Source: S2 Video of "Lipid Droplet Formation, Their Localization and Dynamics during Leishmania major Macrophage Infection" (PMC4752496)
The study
The authors infect mouse (BALB/c) bone marrow-derived macrophages in culture with the parasite Leishmania major and use gene expression analysis, fixed-cell staining and live imaging to study lipid droplets, the neutral lipid stores of cells, during infection.

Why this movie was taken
It is the live recording begun early in infection; another covers a later stage. Macrophages were exposed to parasites for 30 min, then stained with Bodipy 493/503 (green, neutral lipids including lipid droplets). Red is DsRed made by transgenic parasites; the caption says "DsRed or WT parasites", but red signal in the frames suggests DsRed. The methods say extracellular parasites were washed out before staining. Spinning-disk confocal, 40x objective, 37°C; single two-colour panel. The caption gives one image every 15 min for 18 h, but the file has 57 frames, which does not fit both, so the exact interval is unsure. No clock or scale bar is visible in the first and last frames.

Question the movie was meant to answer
Where is the lipid droplet signal in the cells and relative to the parasites, and does it change over time?

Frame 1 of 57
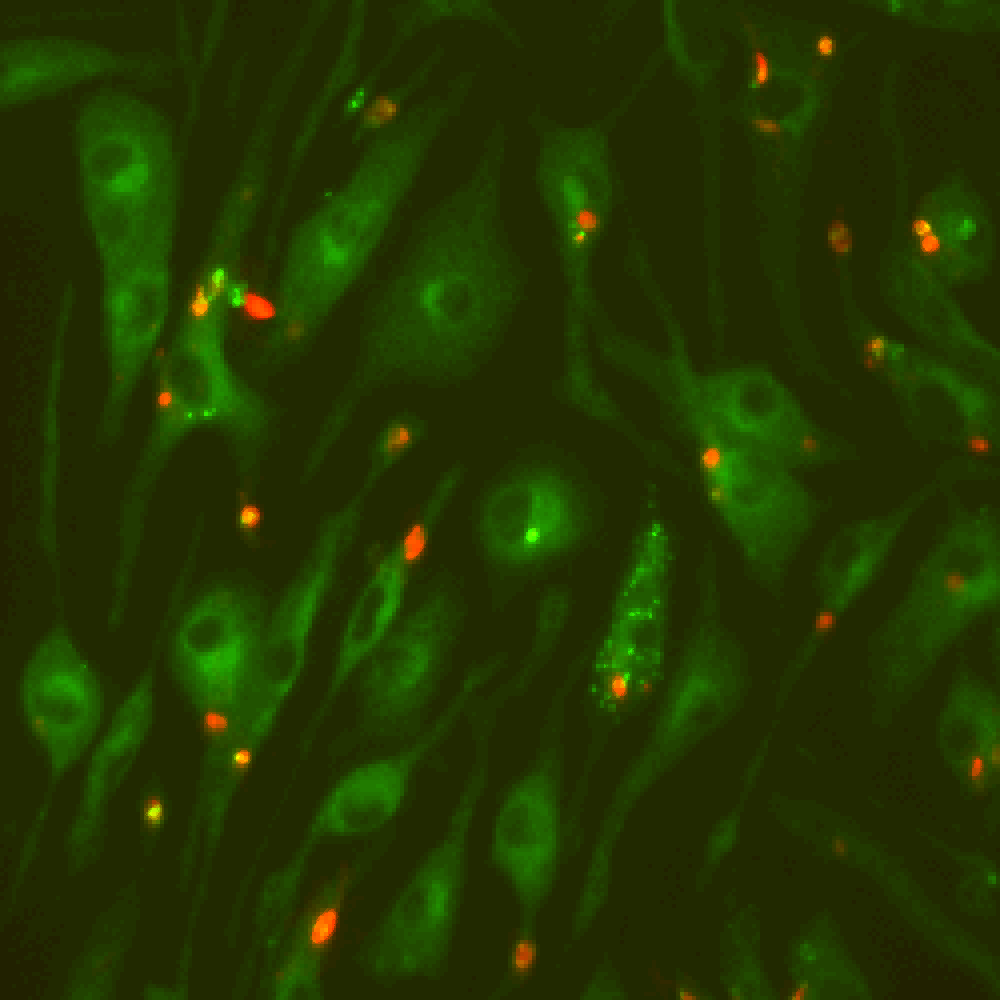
Bone marrow-derived macrophages have just met *Leishmania major*, and most still hold little stored neutral lipid. Macrophages normally engulf the parasites into vacuoles that mature into acidic, lysosome-like compartments. In other work, promastigotes survive there and transform into rounder, non-motile amastigotes over a day or more. Lipid droplets, cores of triacylglycerol and cholesteryl ester under a phospholipid monolayer, bud from the endoplasmic reticulum and supply fatty acids for energy, membranes and inflammatory mediators. The experiment asks whether infection changes these stores and whether droplets gather near parasites.

In most of these elongated macrophages, Bodipy is diffuse and strongest beside the dark nucleus, probably dye in the ER and other internal membranes rather than in droplets. Droplet load already varies: one spindle-shaped cell carrying a DsRed parasite is packed with small puncta, while other parasite-associated cells have few or none, so a parasite alone does not predict droplet content this early.

DsRed parasites are compact ovals or spots, many at cell margins or along processes; one plane cannot separate attached from engulfed. Several carry or adjoin bright Bodipy signal, which could be parasite lipid, host droplets close by, or overlap in depth. Whether that association persists is what later frames can test.

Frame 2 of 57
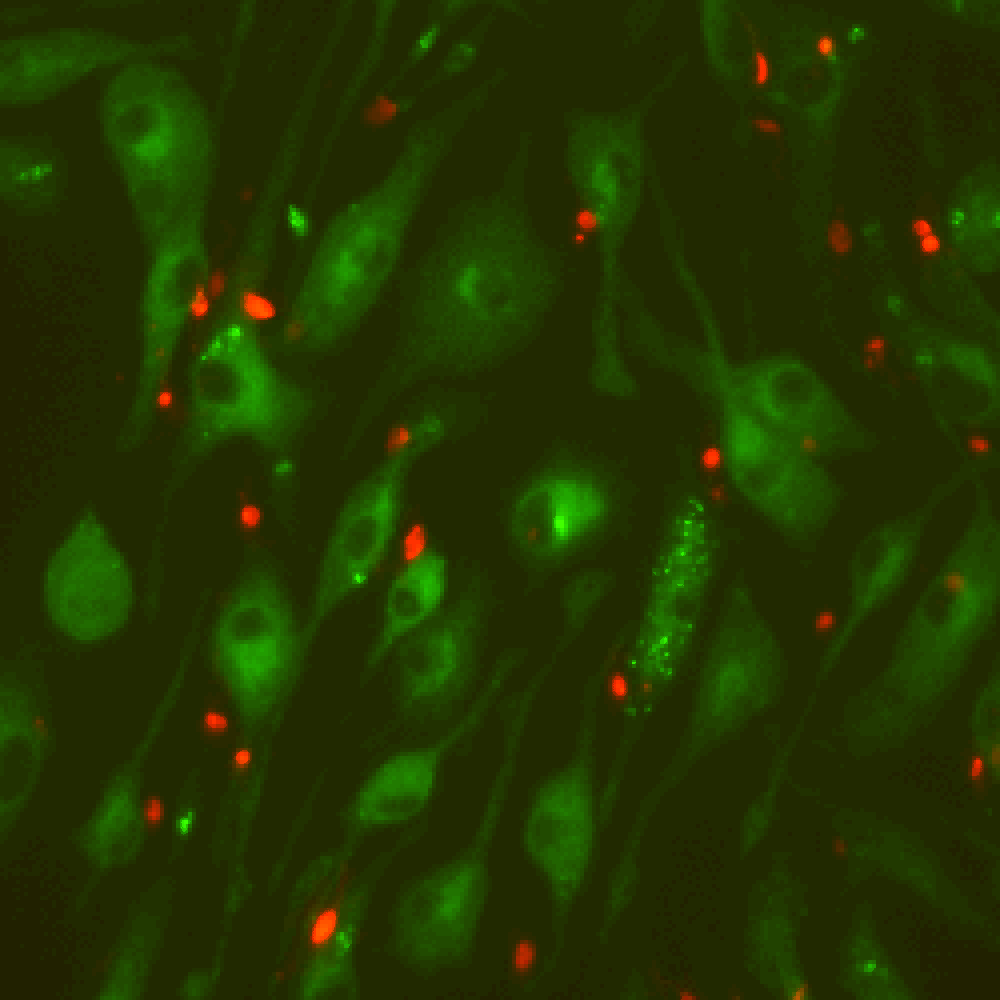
The macrophages crawl and reshape while their lipid stores change little. A spindle-shaped cell has carried its nucleus and cell body toward its parasite-associated tip, probably by actomyosin-driven migration. Another has shortened into a smooth teardrop with no clear nuclear outline, perhaps rounding out of focus or entering division. The droplet-rich cell keeps its many puncta, so its load is a stable cell state rather than a brief flash.

The parasites have not detached from their hosts. The DsRed pattern exactly repeats frame 1, while the Bodipy field is displaced as a whole, so the DsRed image is probably not updated and overlap cannot be judged here.

That offset is still informative. Several small Bodipy clusters that overlapped parasites in frame 1 now appear beside the old DsRed positions, shifted roughly with the field. This argues against the overlap being only DsRed bleed-through and favours real lipid in the parasites or in host droplets tight against them.

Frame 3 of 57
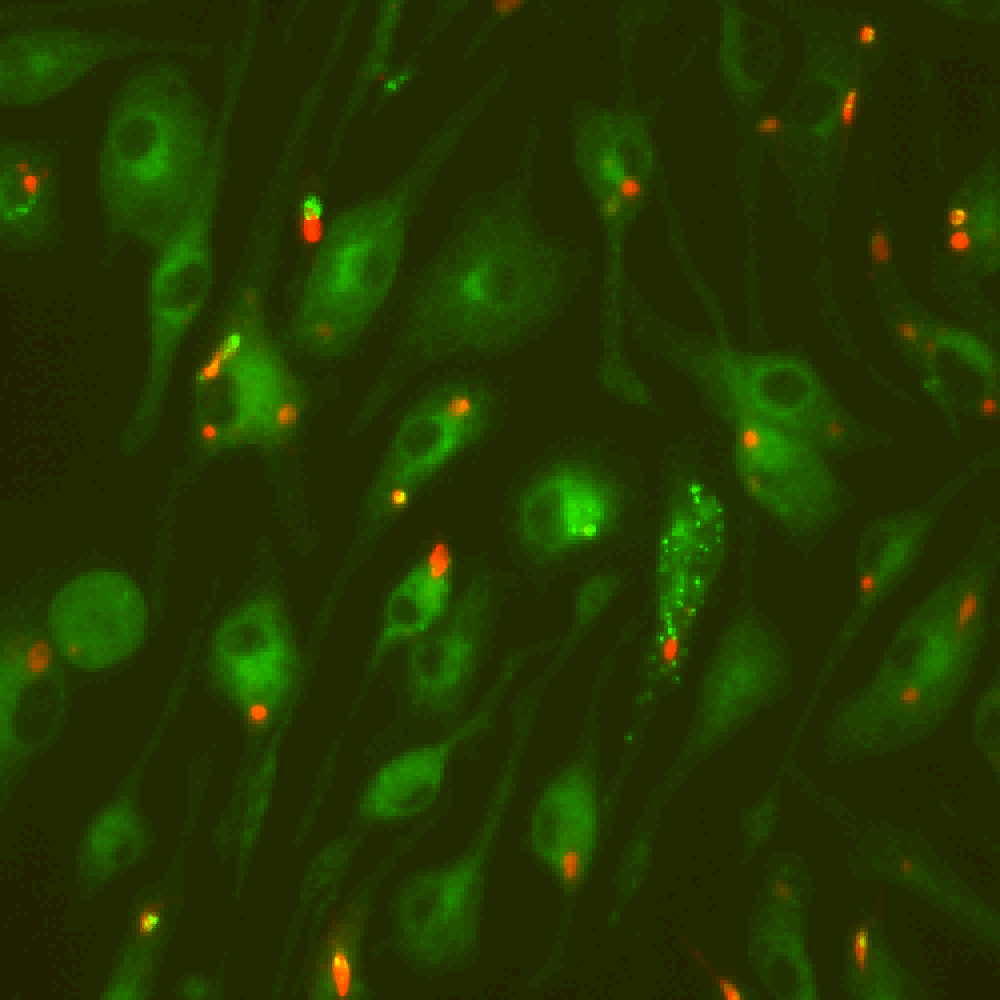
With DsRed and Bodipy in register again, the parasites prove to have stayed with their macrophages, which supports the earlier view that the frame 2 DsRed image was stale. Several lipid clusters travel with parasites. The migrating spindle cell has drawn its nucleus and body up to the parasite at its leading end, and the Bodipy spot at its rear has come along, now overlapping a second parasite. In the triangular macrophage, the cluster beside the nucleus lines up with an elongated parasite. In the rounded central macrophage, the brightest Bodipy spot coincides with a small DsRed spot, so this cell too probably carries a parasite. Such movement together favours lipid inside the parasite or droplets held against its vacuole, but this resolution cannot separate them.

The association is selective, because many other parasites have little Bodipy. The droplet-packed cell now shows a parasite among its puncta, with no clear change in load.

The teardrop cell has become a smooth sphere without a nuclear outline, probably mitotic rounding with nuclear-envelope breakdown, although detachment or death remains possible.

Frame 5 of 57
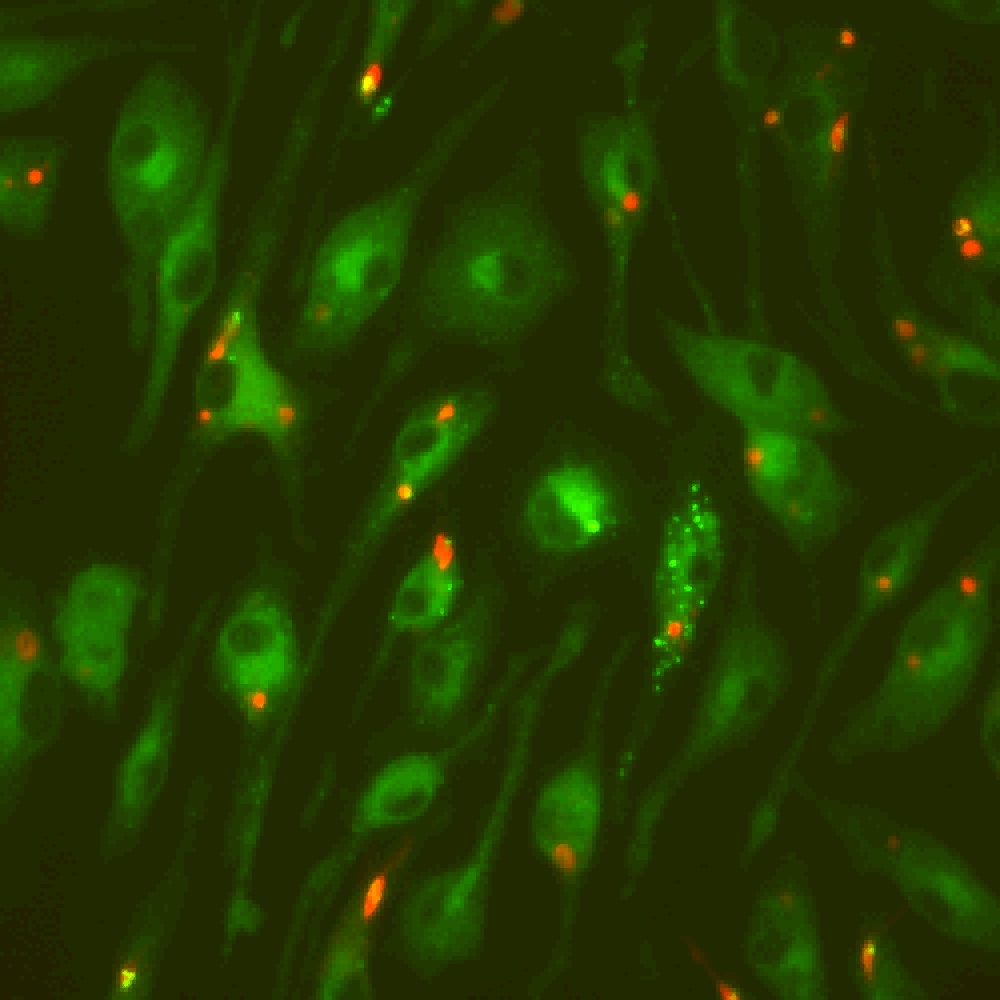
The rounded macrophage is probably dividing: after staying spherical for one more frame, it elongates and becomes lobed. This fits anaphase elongation with cortical blebbing and strengthens the mitosis reading, but two separated daughters are not yet visible. It still overlies a faint DsRed spot, so host division could share out parasites if that one is internal.

Lipid keeps moving with some parasites. The strongly Bodipy-associated parasite travels far toward a neighbouring process while its lipid shifts from one side to the other and then overlaps more. Rotation could explain this, though movement between channel exposures could exaggerate the separation. Whether host transport or parasite swimming moves it is unclear. Other parasites retain tapered bodies and thin DsRed extensions, probably flagella, suggesting that they remain promastigote-like.

Faint Bodipy puncta now appear in several cell bodies and processes, and those in the droplet-rich cell look sharper. This could be early droplet growth, but a focus shift is equally plausible until they persist.

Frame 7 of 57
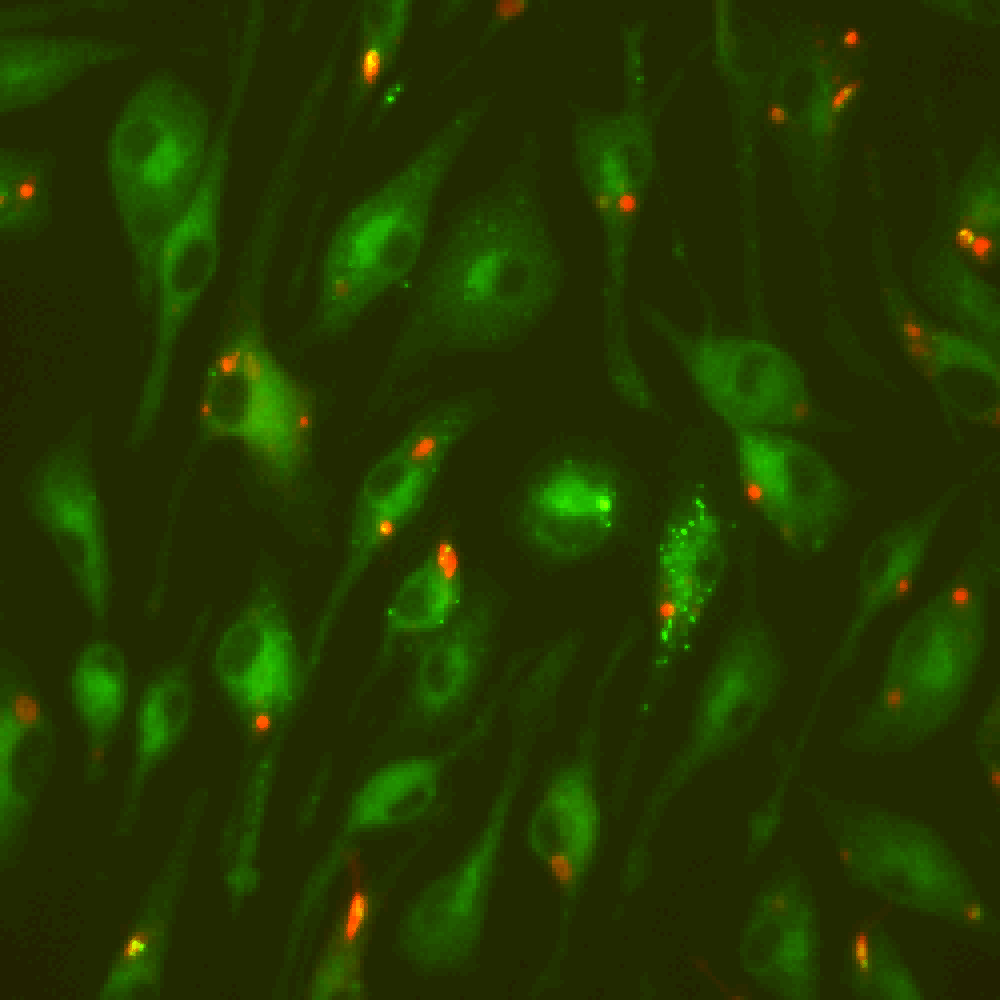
The rounded macrophage has divided, confirming the mitotic reading. Its lobed body resolves into two daughters that separate, taper and spread, each with a dark nuclear outline again, as expected when nuclear envelopes re-form and adhesion returns. A small sphere beside them appears only briefly, probably a cortical bleb or fragment. The faint DsRed spot stays with one daughter, at its far end, while its sister shows none in this plane. If the parasite is internal, division has shared out infection unequally, without any sign that it was blocked.

Fine Bodipy puncta persist in several other cell bodies, including near the margin of a small parasite-bearing cell, which favours real droplets over a passing focus shift, though the increase is modest. The droplet-rich cell remains the exception. Lipid near parasites is mixed: some parasites keep their overlap, but in the triangular macrophage the bright apical cluster shrinks to a small spot as the cell reshapes, through dispersal or movement out of plane.

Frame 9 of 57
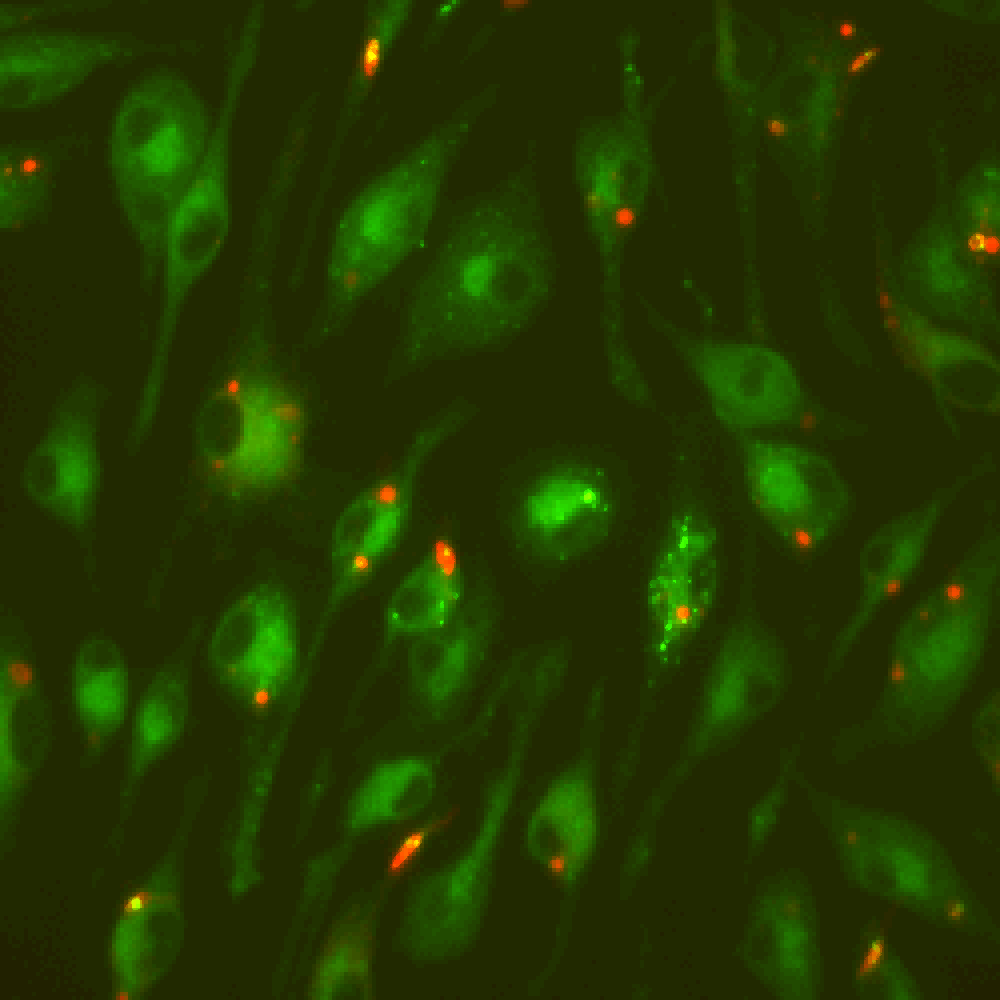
Parasites in one macrophage appear to be breaking down while neutral lipid builds up slowly elsewhere. The multiply infected macrophage draws in its extensions and rounds up; its DsRed spots shrink around the nucleus and margin, and a diffuse DsRed haze fills the cytoplasm beside the nucleus. Spot-bound DsRed has more than halved since frame 3, yet total DsRed in the cell is unchanged, so protein has probably leaked from damaged parasites into the host rather than bleached. Digestion in lysosomes would explain this; a depth change would not spare the nucleus. In the neighbour touching the smooth oval cell, the parasite passes from one side of the nucleus toward the opposite margin, perhaps in a vacuole carried by host motors, although crawling on the surface would look similar. One tapered parasite makes a quick jump, reorients and keeps its flagellum-like extension, so it is probably still a promastigote and may be outside.

Fine Bodipy puncta become clearer in several macrophages, including a broad one with no visible parasite, so droplet growth need not require a parasite in the same cell. In the droplet-rich cell, puncta gather into brighter clumps around its parasite, without a clear gain in total load. The two daughters stay separate.

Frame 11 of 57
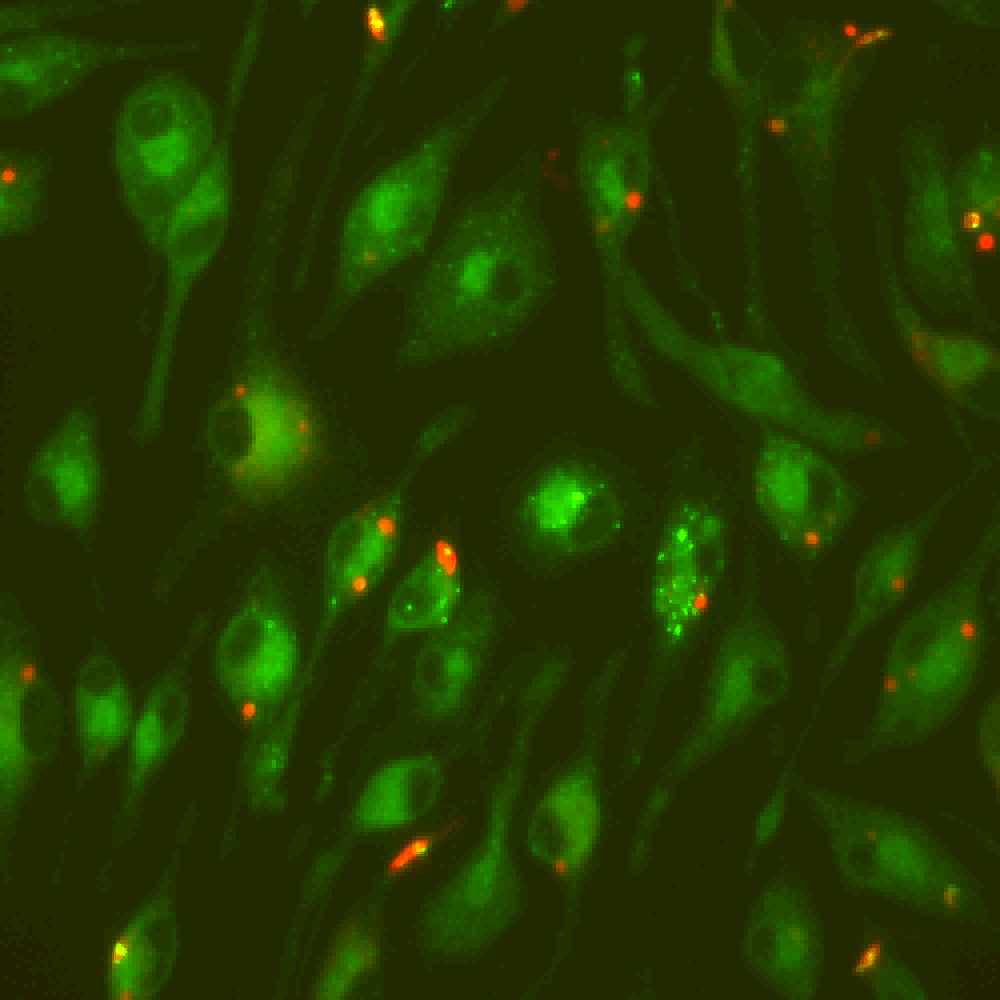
The macrophages keep remodelling, and parasite fates diverge. In the multiply infected macrophage, DsRed spots keep shrinking as the cytoplasmic haze grows; the macrophage between the free-looking promastigote and the droplet-rich cell shows the same, a smaller parasite at its base and a widening haze beside its nucleus. Parasite breakdown is therefore probably not confined to one host.

In the droplet-rich cell, which shortens slightly, puncta become fewer-looking, larger and rounder while its parasite, still compact, shifts from among them to the cell margin. Clustering, fusion or growth could explain the larger puncta, but the parasite's departure weakens my earlier suggestion that they were gathering around it. Near the field's edge, two adjoining parasites separate, and the bright Bodipy centre stays with only one, favouring lipid in or tightly bound to that parasite over chance proximity.

The smooth oval macrophage holds its shape for one frame, then loses its nuclear outline and elongates in both directions, with a faint DsRed spot near one tip. Entry into division is the likeliest reading, although it never became a sphere. The doubly infected spindle cell retracts its long process, whose tip still holds puncta, and keeps both parasites.

Another parasite still shows a slender body and flagellum-like thread. Fine droplets remain modest in most cells.

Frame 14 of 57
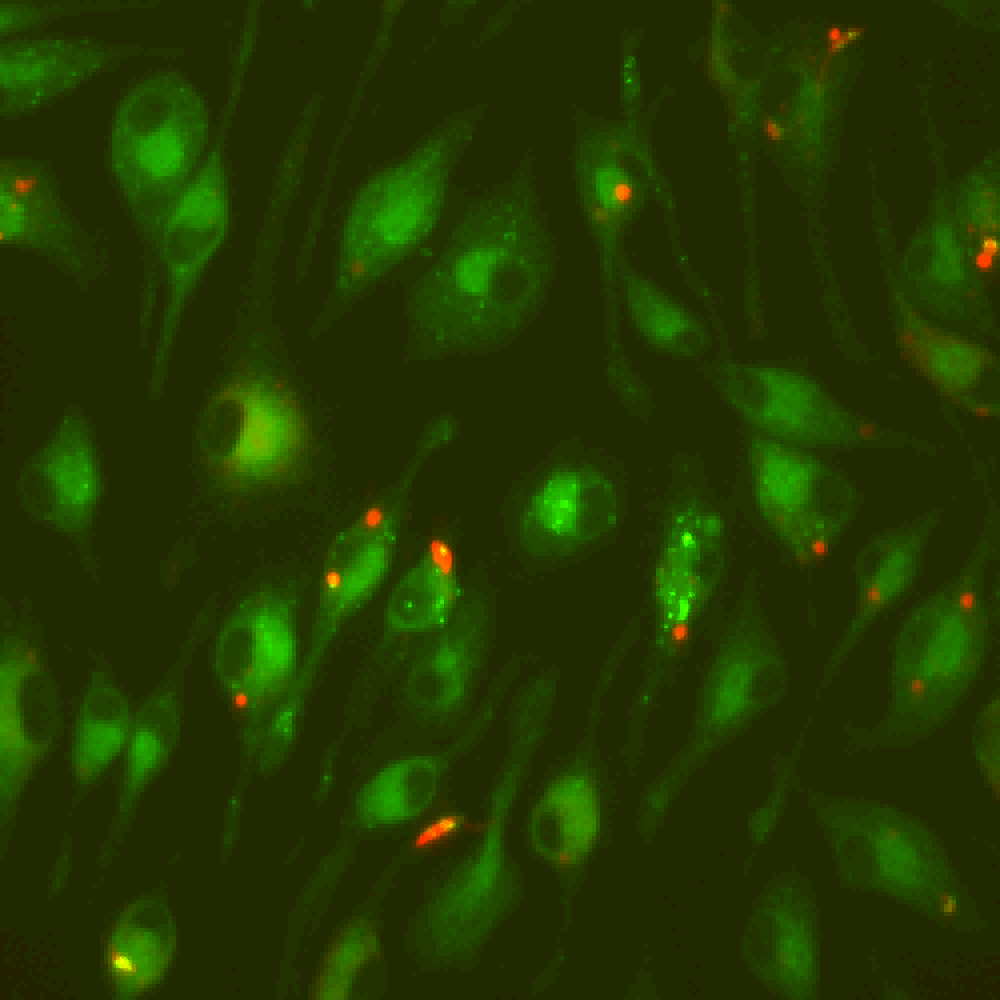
A second macrophage has divided. The elongated oval cell pinches into bulging lobes, separates within one more frame, and the daughters regain dark nuclear outlines facing the old cleavage plane. The faint DsRed spot stays at the far tip of one daughter, with none visible in the sister, so if it is internal, infection is again shared unequally.

In the multiply infected macrophage, the DsRed spots have almost vanished: about a tenth of the spot-bound signal of frame 3 remains, while the cell's total DsRed is unchanged and now lies spread beside the nucleus. That conservation argues against bleaching or escape and favours parasites that have ruptured or been digested, leaving DsRed in host compartments or cytosol. The central macrophage also loses its small DsRed spot.

The tapered promastigote glides in small steps, flagellum-like thread leading, and carries a Bodipy-bright spot at its forward end. With no clear host cell body around it, this favours lipid inside the parasite. The two parasites that had separated come together again, yet only one keeps strong Bodipy overlap.

In the droplet-rich cell, the parasite slides to the cell's pole, beside a droplet cluster already nearby, so proximity here need not mean recruitment.

